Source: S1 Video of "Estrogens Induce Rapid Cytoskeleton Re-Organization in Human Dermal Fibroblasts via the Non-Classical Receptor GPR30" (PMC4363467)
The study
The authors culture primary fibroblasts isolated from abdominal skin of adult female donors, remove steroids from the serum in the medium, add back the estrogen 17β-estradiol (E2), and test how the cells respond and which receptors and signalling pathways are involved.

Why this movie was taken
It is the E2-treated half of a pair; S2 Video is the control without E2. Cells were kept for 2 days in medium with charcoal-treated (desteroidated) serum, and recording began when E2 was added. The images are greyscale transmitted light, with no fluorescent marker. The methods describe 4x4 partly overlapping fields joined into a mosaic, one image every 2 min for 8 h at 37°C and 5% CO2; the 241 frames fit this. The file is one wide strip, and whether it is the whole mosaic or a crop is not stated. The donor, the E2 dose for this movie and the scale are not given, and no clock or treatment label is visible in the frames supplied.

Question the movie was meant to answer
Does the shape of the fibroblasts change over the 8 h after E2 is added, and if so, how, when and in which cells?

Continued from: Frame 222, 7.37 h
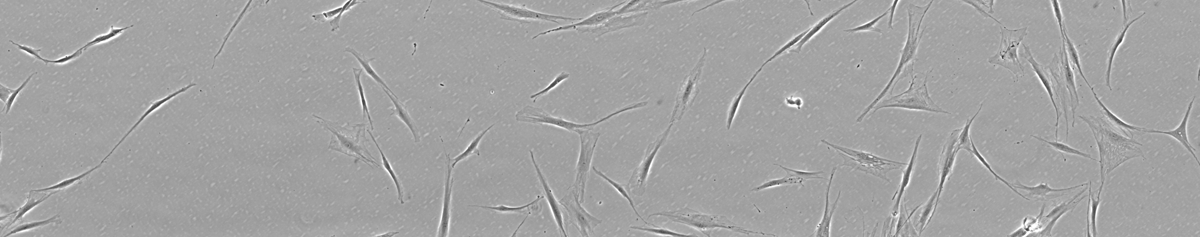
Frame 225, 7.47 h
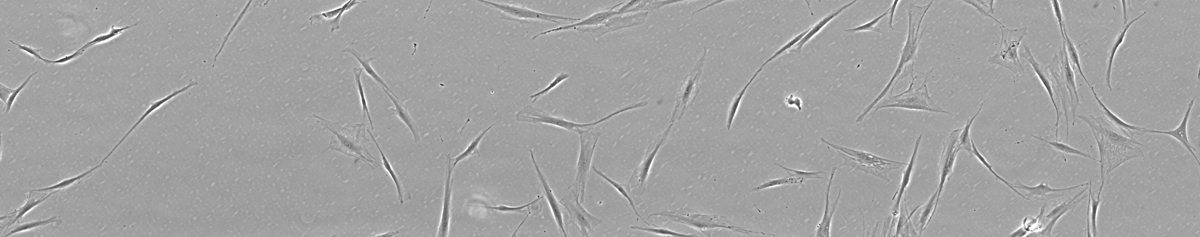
Most fibroblasts hold their shape over these 6 minutes, while the newly divided cells continue to respread. In the denser region, the two daughters stay close together and bright, so they are still thick, but their outline keeps shifting into short, irregular projections. New protrusions are probably testing the substrate before stable adhesions and a long axis form. The outer daughter of the sparse-region chain stays a tethered spindle and extends its fine free tip slightly, which fits renewed protrusion after division; its sister, already flattened along the neighbour, does not visibly change.

In the close-up, one fibroblast keeps its broad, thin, fan-shaped end without advancing it, and its spindle-shaped neighbours keep their tips. A short side projection on one spindle loses its dense tip and looks thinner, probably a small local rearrangement. The loose body drifting over the bipolar cell does not change its shape. About 7.5 h after E2, spindle and flat forms still coexist, with no shared response visible.

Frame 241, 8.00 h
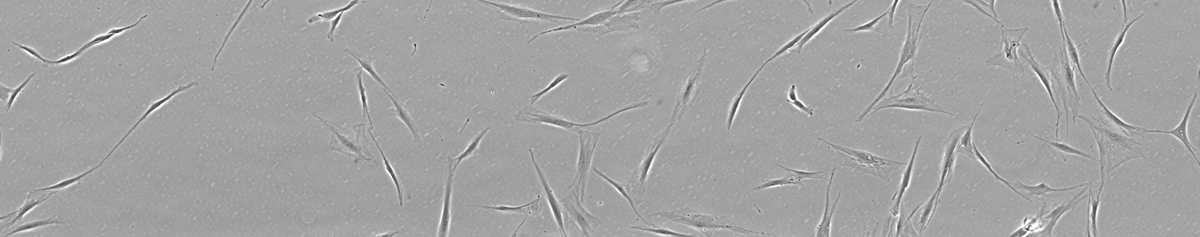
The recently divided fibroblasts finish the movie by returning toward the spindle form. In the denser region, the two daughters stay compact until about 7.57 h, then lengthen from 7.63 h, each away from the other, into an angled end-to-end pair by 8.00 h as the halo fades. Cortical tension is probably still falling while new polar adhesions and protrusion set a long axis; whether a bridge still joins them is unclear. The outer daughter of the sparse-region chain steadily extends its free tip, recovering much of its mother's length, while the chain's opposite end draws in slightly, perhaps as the chain shifts outward. Near the upper margin, the new lamella has become a slender second process by 8.00 h.

In the close-up, a short spindle keeps its contact with a longer neighbour and its small side lamella, so adhesion there holds.

Over 8 h of E2, cells divided, released tails, branched and crept individually, but I see no common switch in shape. Spindles persist and re-form after division; whether E2 favours that, or subtly changes elongation, needs measurement against the control.

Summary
Dermal fibroblasts set their shape by balancing actin-driven protrusion and adhesion against actomyosin tension. From the first frame most are narrow spindles, with some broad, flat cells, and most hold their form for 8 h while creeping, ruffling or releasing an end. The most dramatic changes accompany five divisions. A denser-region cell that is already round at the start is two-lobed by 0.40 h. A sparse-region cell rounds by 0.33 h and forms two spindles by 1.17 h. Its undivided neighbour rounds by 3.33 h, splits at 3.63–3.67 h and respreads as two spindles by 4.10 h. The outer cell of the same chain recoils at 6.10 h and splits by 6.67 h, its inner daughter flattening along a neighbour. A denser-region spindle loses its last long process at 6.33 h, is two-lobed by about 6.9 h, and its daughters are lengthening at 8.00 h. Adhesion loss and cortical contraction probably drive rounding, and the reverse permits respreading. These molecular steps are inferred, since nothing is labelled.

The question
Partly. I see no synchronous or population-wide shape change after E2: frames 0.00, 3.33, 5.03, 6.27 and 8.00 h all show mostly spindles with a few flat cells. Individual cells change in both directions. An angular cell becomes bipolar by about 1.8 h and a fan-ended spindle draws out a narrow process at 5.4–6.1 h, but a broad cell grows spikes and a side lamella from about 3.95 h and becomes star-shaped. The rounding episodes are mitotic and reversible.

The difference from S2 may lie in keeping shape rather than changing it. Without E2, cells also begin as spindles, but several shorten within the first 1–3 h and some later grow side branches. In strict outlines, median aspect ratio stays at 3.4–3.8 here but falls from 3.5 to 2.5–2.8 in S2. This is weak evidence: it is one field each, S2 loses image contrast, a looser outline shows a late fall here too, and single cells followed through show no consistent trend. The pair therefore suggests, but does not show, that E2 helps maintain the spindle form.

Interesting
1. Daughters regain an elongated form quickly, often end to end and near the mother's axis. In other cells, retraction fibres provide a memory of the interphase shape (PMC7614879); here that cause is a guess, and neighbours may guide some daughters. Label adhesions and membrane, compare mother and daughter axes, and ablate retraction fibres.

2. Four cells seen entering mitosis first pulled in a free end, at about 0.27, 3.1, 6.10 and 6.33 h, before becoming balls. The last had already released its other end near 5.8 h, after its lower process reached a neighbour. In other cells, adhesion falls before mitotic rounding (PMC10104879). Confidence is good for the sequence but low for stepwise weakening. Image paxillin with a cell-cycle reporter in many cells, with and without E2.

3. One flat cell in the sparser region trades a smooth edge for spikes, an indented flank and a new side lamella from about 3.95 h, and keeps them to 8.00 h. Renewed local protrusion beside contraction could do this; ordinary variation could too, and S2 also contains branching cells. Confidence that E2 matters is low. Measure area and solidity of flat cells blind in both movies, then test Rac and RhoA sensors and receptor blockers.

